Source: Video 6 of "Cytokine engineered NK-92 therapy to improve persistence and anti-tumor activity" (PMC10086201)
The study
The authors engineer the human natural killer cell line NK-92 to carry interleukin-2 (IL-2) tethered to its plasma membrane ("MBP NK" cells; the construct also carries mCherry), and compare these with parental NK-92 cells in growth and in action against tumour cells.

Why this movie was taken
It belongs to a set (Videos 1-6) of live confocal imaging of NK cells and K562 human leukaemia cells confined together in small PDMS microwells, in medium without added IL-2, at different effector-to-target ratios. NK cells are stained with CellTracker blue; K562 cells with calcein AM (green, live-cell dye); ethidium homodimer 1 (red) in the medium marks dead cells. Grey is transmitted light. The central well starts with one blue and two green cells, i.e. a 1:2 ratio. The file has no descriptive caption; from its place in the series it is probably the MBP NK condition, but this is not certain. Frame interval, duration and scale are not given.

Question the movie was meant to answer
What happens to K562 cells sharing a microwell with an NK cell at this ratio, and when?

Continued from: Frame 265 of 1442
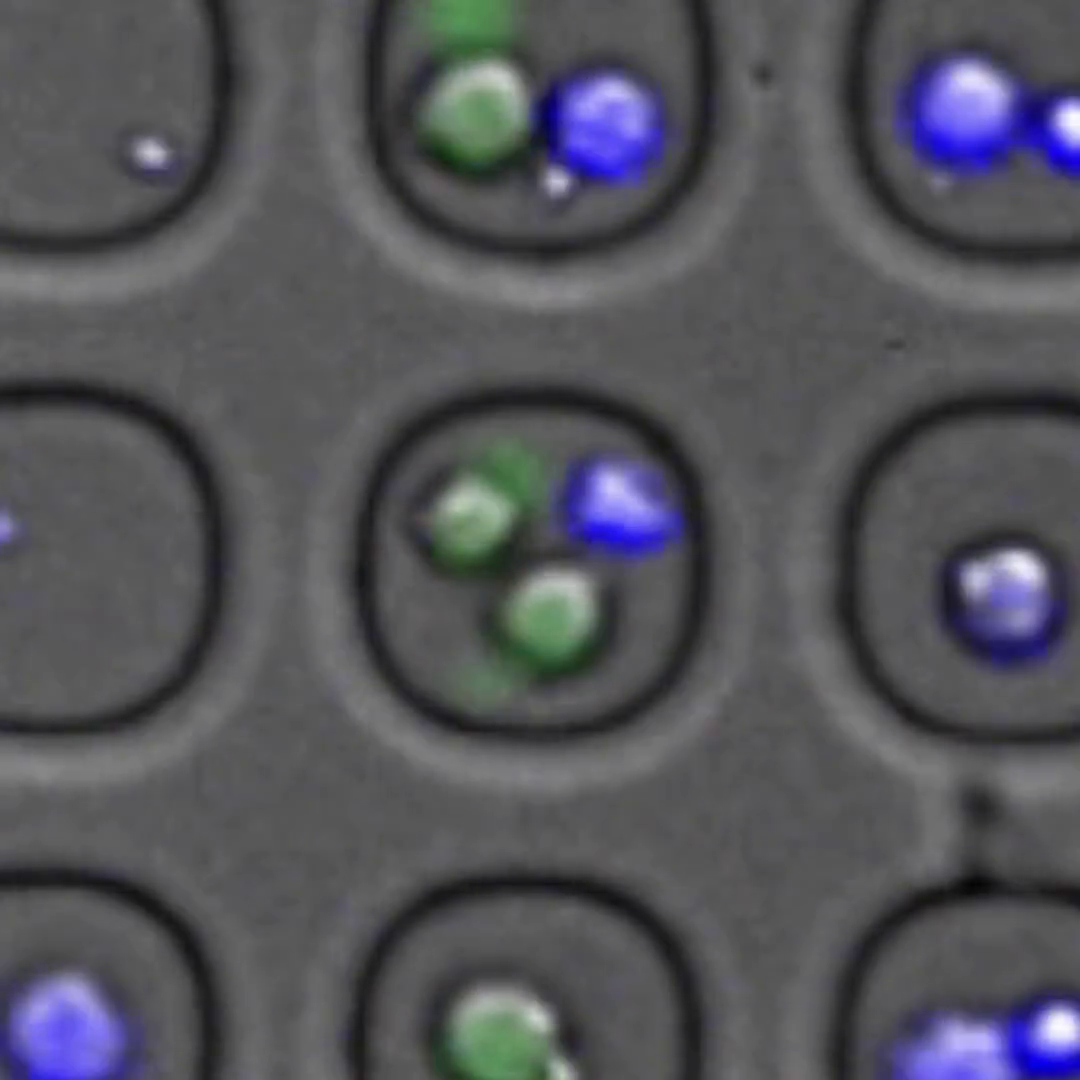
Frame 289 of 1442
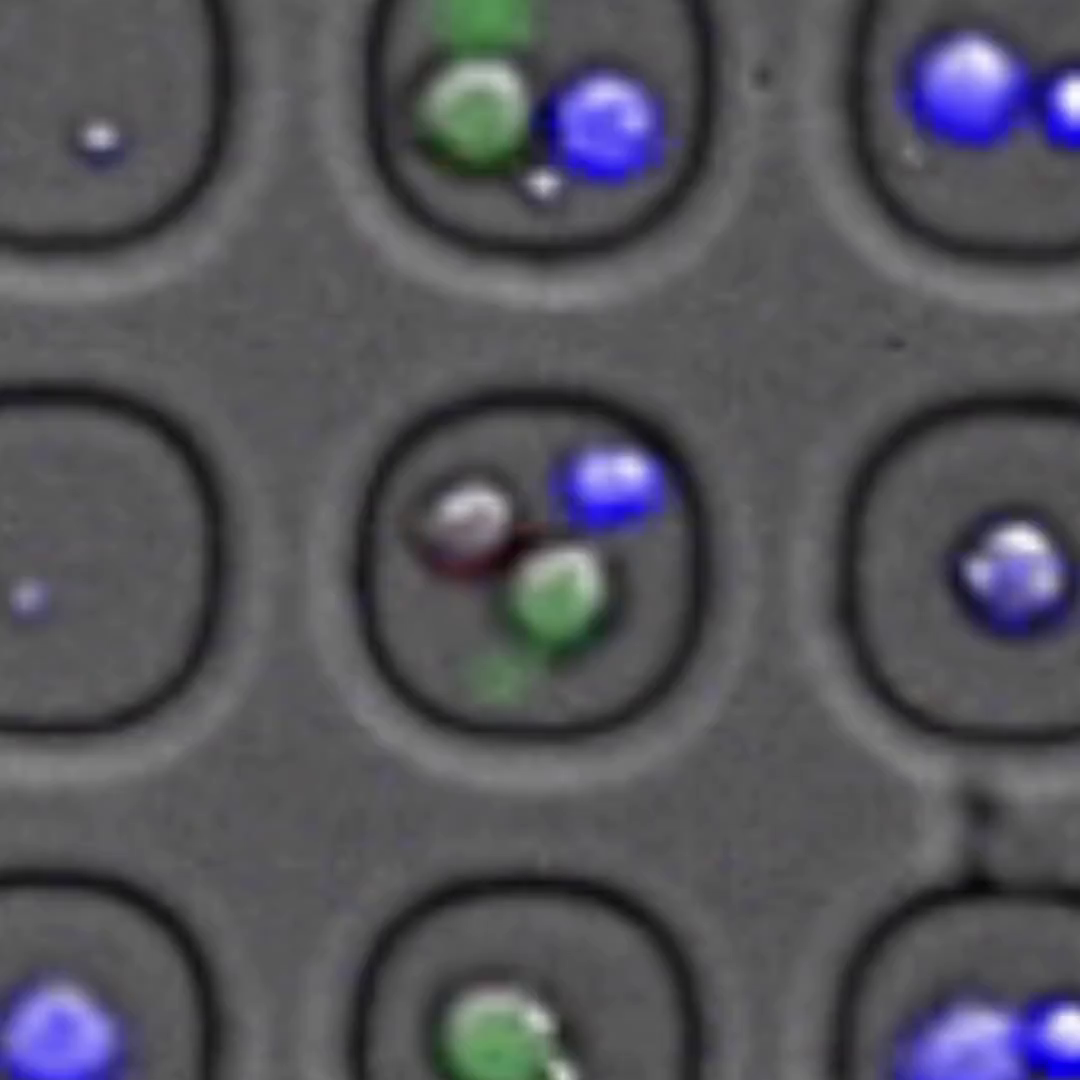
The smaller K562 cell has now died: its membrane has failed, giving the first death in this well. Its body and side bulge both held calcein in the previous image and have both lost it in the next, while a weak ethidium signal appears around the body and toward the larger K562 cell. Calcein retained elsewhere rules out bleaching. Body and bulge empty together, supporting a connected bleb over separate debris. Ethidium is still faint, perhaps because it has only begun to reach and bind nucleic acid.

Persistent blebbing followed by leakage within a single imaging step, without obvious swelling of the body, suits granzyme-triggered apoptosis ending in secondary necrosis, although a gasdermin-type ballooning death, delayed perforin damage or spontaneous death remain possible. The NK cell is not pressed against this target in the image before the loss and lies farther off in the one after, so any lethal hit was probably delivered earlier. It contracts from a wedge to a compact, two-lobed shape and stays motile.

The larger K562 cell keeps its calcein and bulge, so it is still sealed, as is the target in the well above.

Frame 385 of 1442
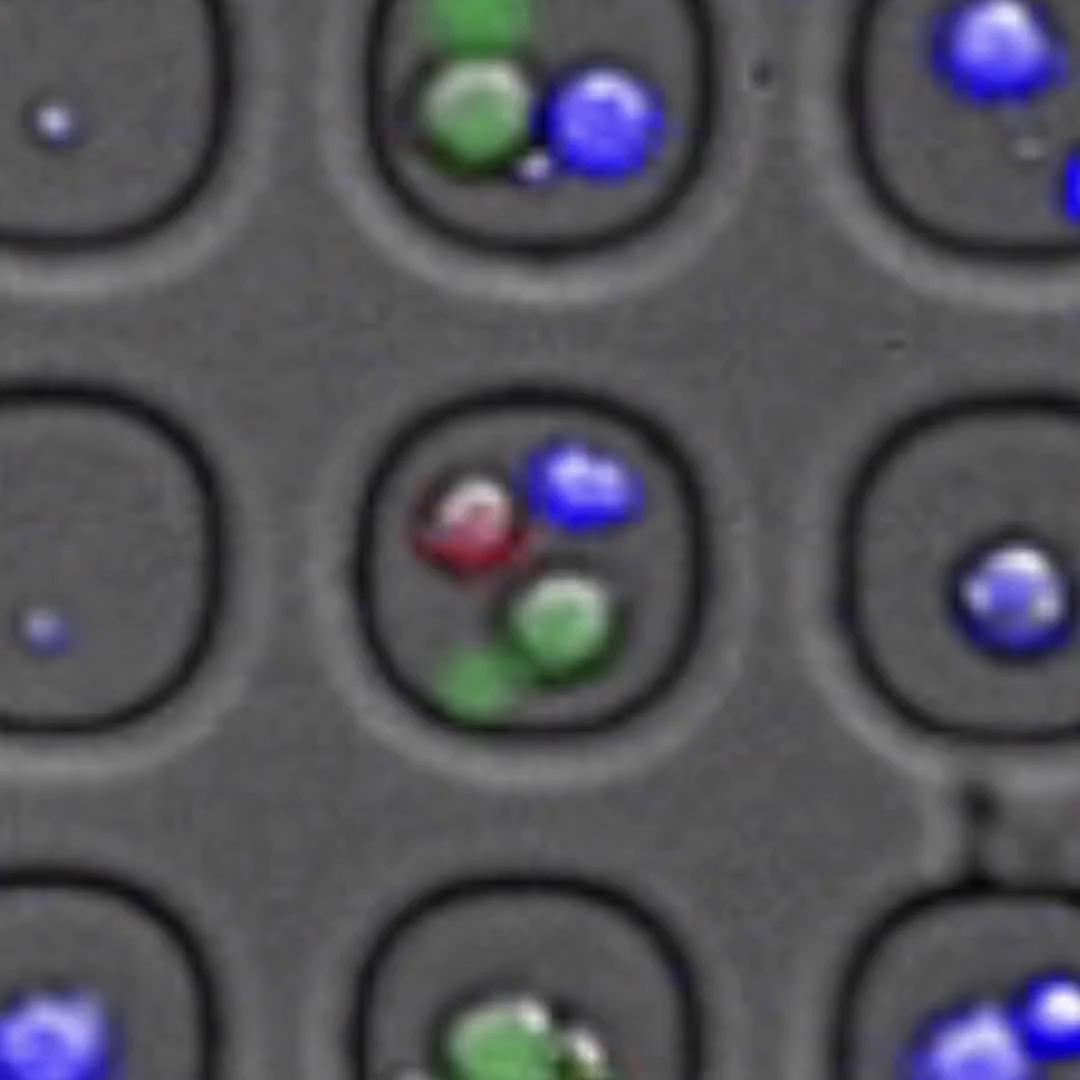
The smaller K562 cell is now unmistakably dead: ethidium builds up gradually in its body after the abrupt calcein loss, as expected when dye diffuses through a failed membrane and binds exposed nucleic acid. This confirms its death and shows that the faint early signal was the start of staining. The corpse stays compact, so I see no fragmentation.

The larger K562 cell remains sealed, with calcein and no ethidium, but its bulge becomes larger and about twice as bright while its body barely changes. Cytoplasm is probably being pushed into a persistent bleb, although a focus change could contribute. Calcein has stopped fading in the living K562 cells and even rises slightly, so the early loss was not steady bleaching. The cell is following its smaller neighbour's course, but death is not yet established.

The NK cell rounds up, shifts toward the corpse, then becomes lobed again, without gripping the living target. It outlasts the first target and stays motile. Below, the K562 cell without a visible NK cell gains more small bodies at its edge, and one of them begins to stain faintly with ethidium while the main body still excludes it. That body is probably a leaking bleb or a dead fragment, which weakens this cell as a healthy comparison.

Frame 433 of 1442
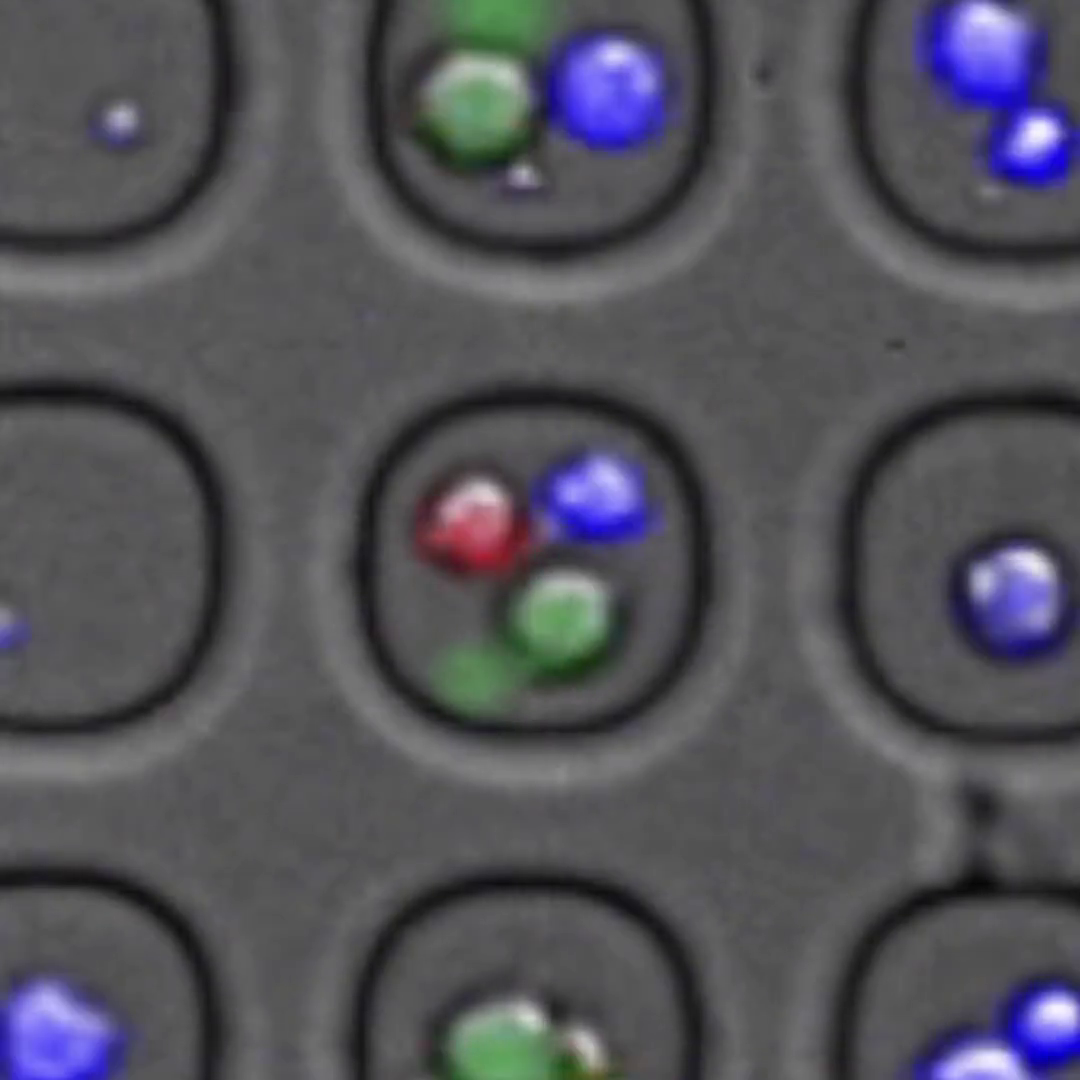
The dead K562 cell keeps taking up ethidium, so its body stains more strongly as dye continues to reach nucleic acid through the failed membrane. The corpse stays compact and in place, with only a faint extension of stain toward the NK cell, perhaps the remains of its emptied bleb.

The larger K562 cell is still sealed, holding calcein and excluding ethidium. Its bulge persists but has stopped enlarging and looks slightly paler, so the growth I described has paused. A bleb that neither retracts nor leaks suggests injury held short of membrane failure, though it does not prove the cell is dying.

The NK cell rounds up from its lobed shape and then tapers, shifting slightly away from the corpse. It ends near the living target but forms no flattened synapse, so I see no second attack. In the well above, the NK cell again separates from its living target. In the well diagonally above, two NK cells come into contact, showing continued motility without added IL-2.

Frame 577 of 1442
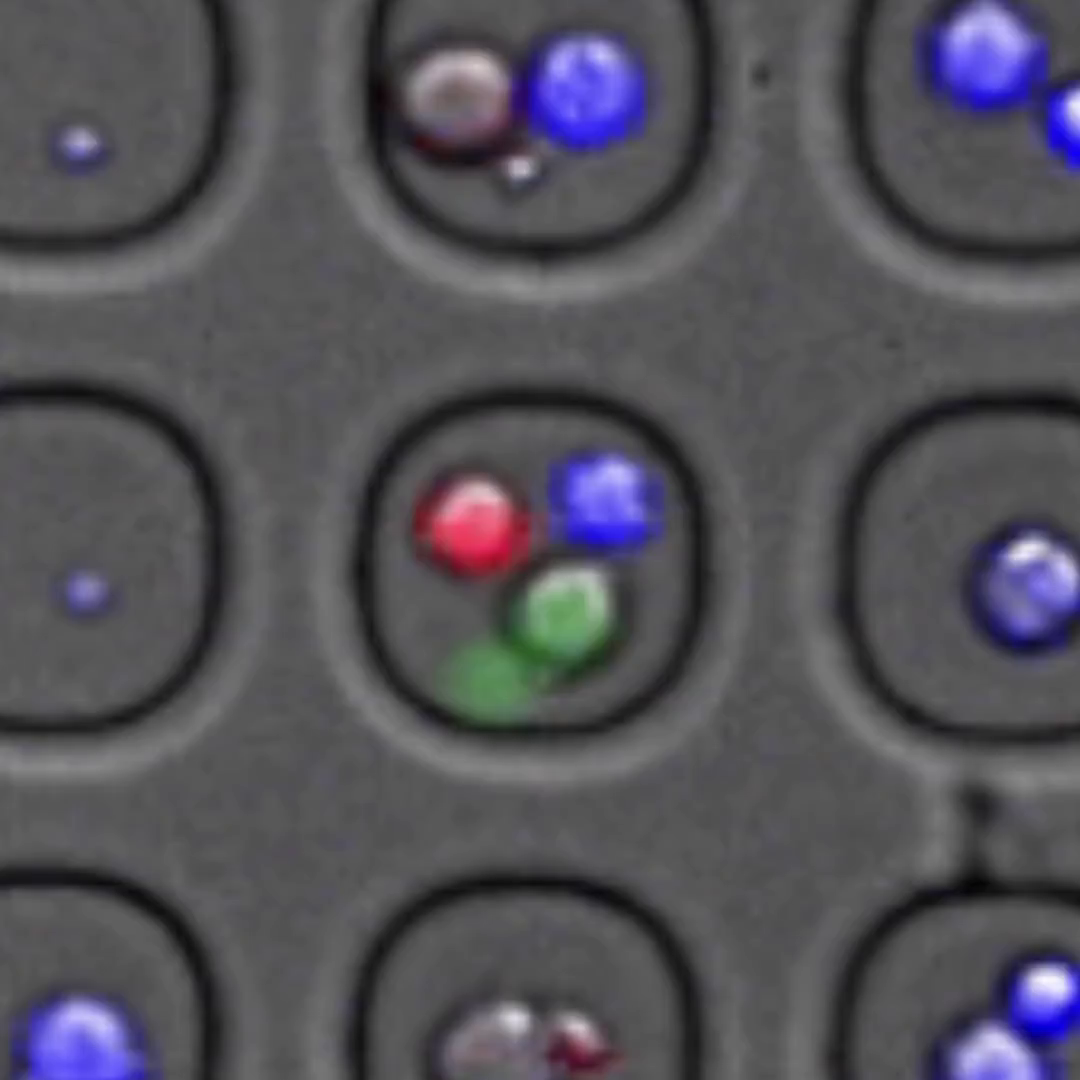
Two more K562 cells lose membrane integrity outside the central well. In the well above, the target abruptly loses calcein midway through the interval, then takes up faint ethidium while the NK cell lies close beside it, as it has for a long time. The target's soft calcein-filled neighbour empties in the same step, so that was probably a connected bleb. Near the end, the K562 cell below also loses calcein. Its side body had already been gaining ethidium while the main body was still sealed, and it still stains more strongly, so leakage there was local before the whole cell failed. No NK cell is visible in that well, so either one lies outside the cropped view or K562 cells can also die this way spontaneously, which weakens the case that NK attack caused every death. In other work, target cells in PDMS wells also died, with swelling and calcein leakage, when simply kept there (PMC2980494).

In the central well, ethidium rises further in the compact corpse. The larger K562 cell still retains calcein in its body and bulge and excludes ethidium, so it remains sealed despite its persistent bleb. The NK cell keeps reshaping, tapering and then becoming compact, without forming a clear synapse with it.

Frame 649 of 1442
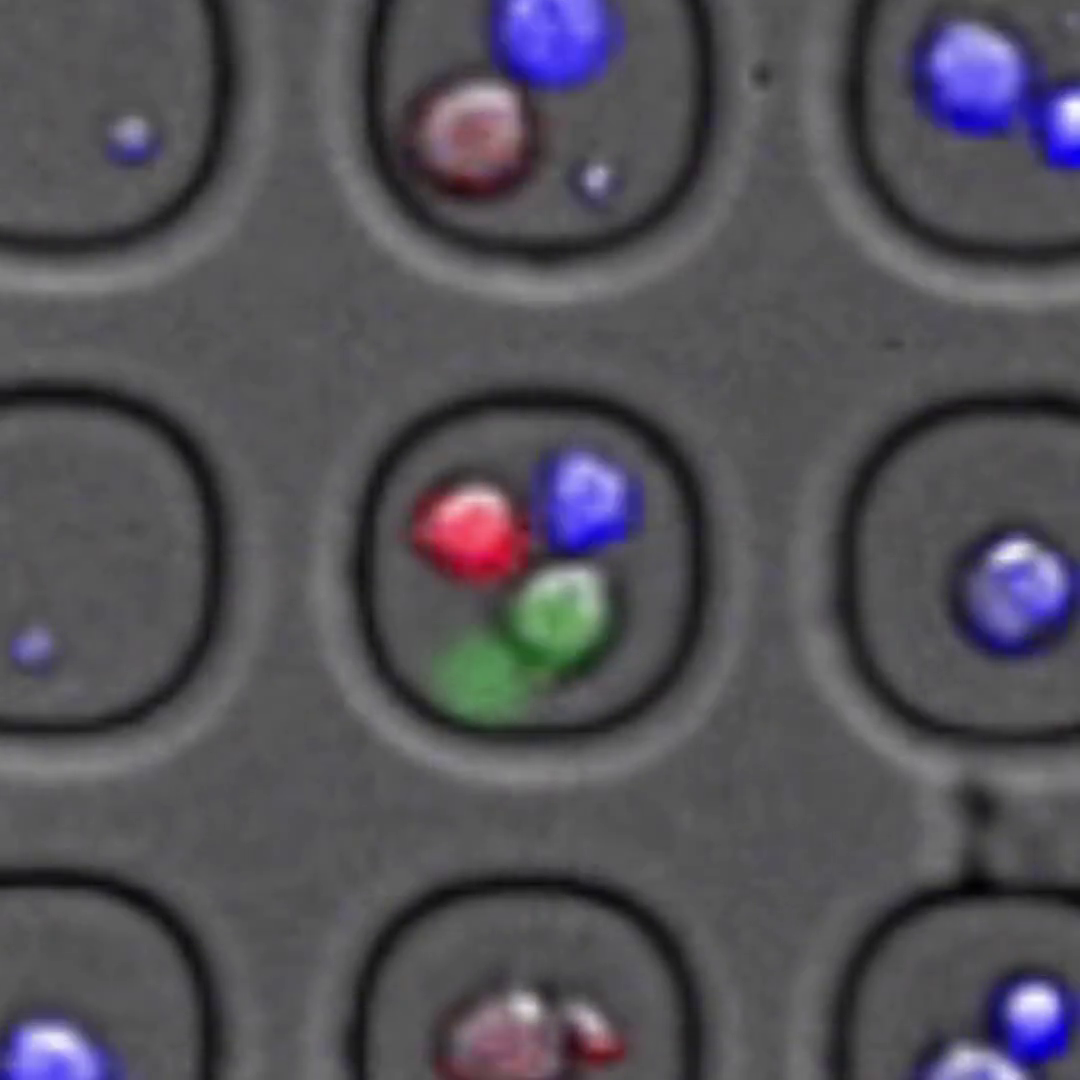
The larger K562 cell still survives beside the NK cell, keeping calcein in both body and bulge and excluding ethidium. Its bulge looks slightly broader, but the cell has stayed sealed far longer after blebbing began than its smaller neighbour did, so persistent blebbing alone does not predict when the membrane fails. The NK cell reshapes from blocky to tapered and ends closer to both the corpse and the living target, still without a clear flattened synapse. The corpse stays strongly stained but becomes angular, probably as its dead body deforms or shrinks.

Ethidium rises slowly in the two more recently dead K562 cells. Below, stain now spreads through the main body, which had lagged behind its side body, confirming that cell's death. In the well above, the NK cell moves around its dead target, and the two change position together; crawling may contribute, but loose particles also shift, so passive movement is possible. Another NK cell, diagonally above, briefly turns spiky and then smooths, suggesting active cortical remodelling.

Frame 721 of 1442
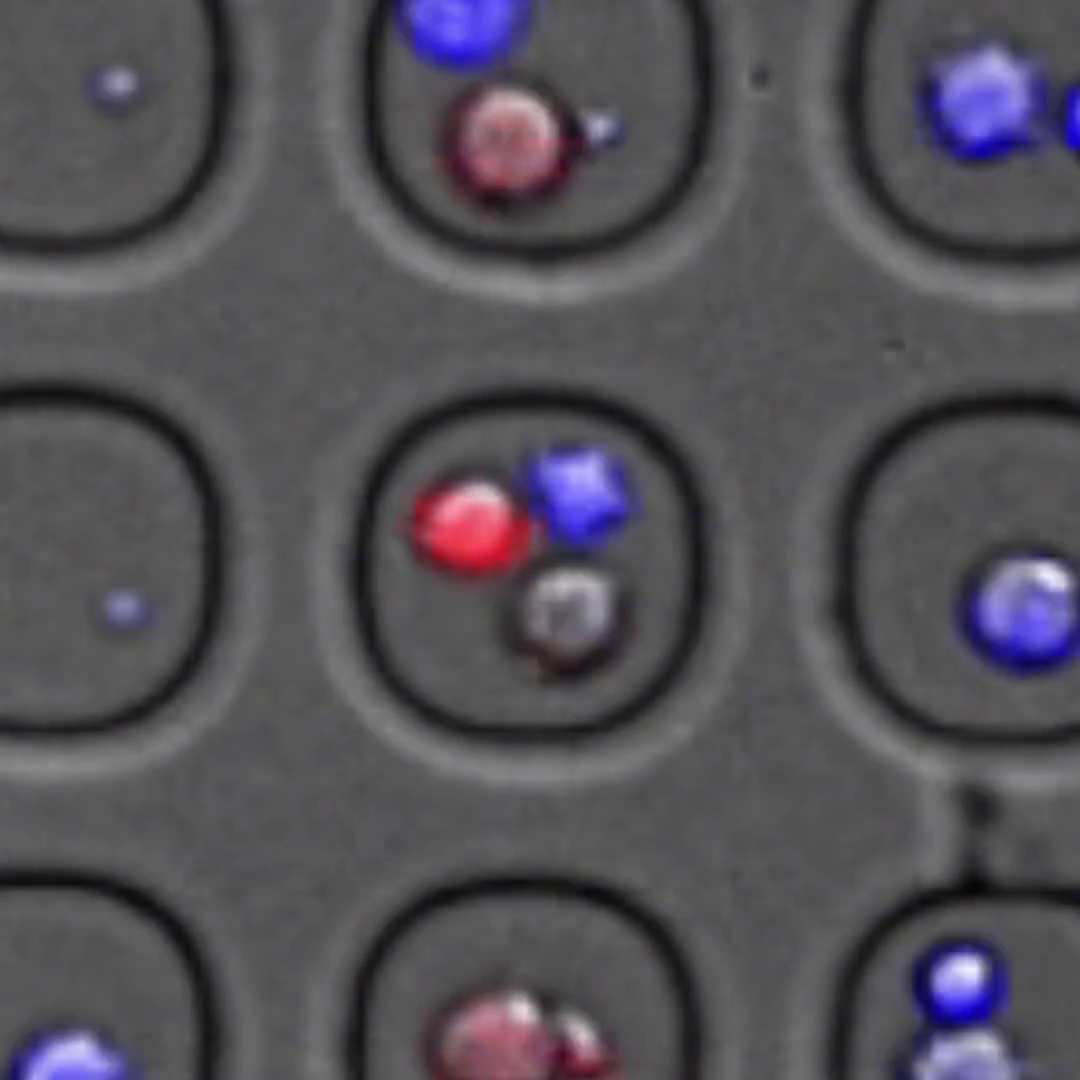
The larger K562 cell now dies, so both targets sharing the central well with this one NK cell are dead. Its body and bulge hold calcein through most of the interval, then empty together near the end, faster than bleaching could explain. The shared loss supports one connected cytoplasm. Ethidium is only a faint trace at the cell's lower edge, as expected soon after rupture, and the body stays compact rather than swelling.

The course repeats the smaller cell's, but with a much longer sealed, blebbing phase. That fits granzyme-driven apoptosis ending in secondary necrosis, perhaps after a weaker hit. The NK cell becomes spiky and stays close to both targets, but I see no flattened synapse, so a fresh attack is unproven, and the death below without a visible NK cell keeps spontaneous death possible.

Ethidium strengthens further in the dead K562 cells above and below, while the NK cell above crawls or drifts across its dead target.

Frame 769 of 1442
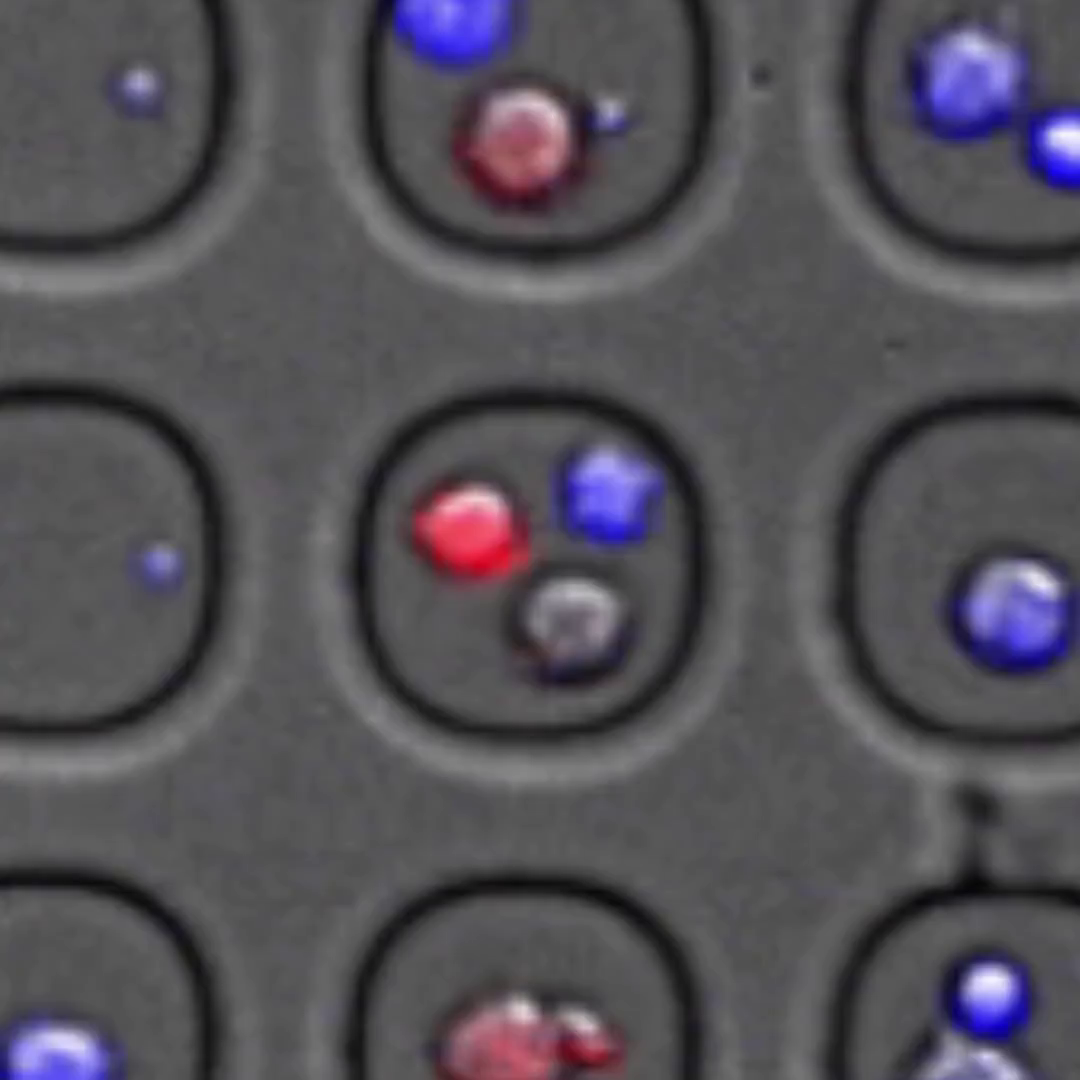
The larger K562 cell stays empty of calcein but has barely begun to stain with ethidium, so its death rests mainly on the abrupt dye loss. Small calcein molecules escape as soon as the membrane leaks, while ethidium must enter and bind nucleic acid before it brightens. The smaller target behaved differently: its ethidium started brighter and roughly doubled over the same number of images after emptying, whereas this cell's stays almost flat. Its leak may be narrower or its nucleic acid less accessible. The body remains compact, with no visible swelling or breakup.

The NK cell stays spiky and CellTracker-positive, and late in the interval moves off the smaller corpse, opening clear gaps to both targets. It has therefore outlasted both without added IL-2, whatever caused their deaths. The move may be active crawling, although loose particles in neighbouring wells shift by similar distances, so fluid motion could contribute.

The smaller corpse remains strongly stained, and ethidium rises in the dead K562 cells above and below, where the main body is catching up with its side body. Diagonally above, a second NK cell comes further into view beside its neighbour.

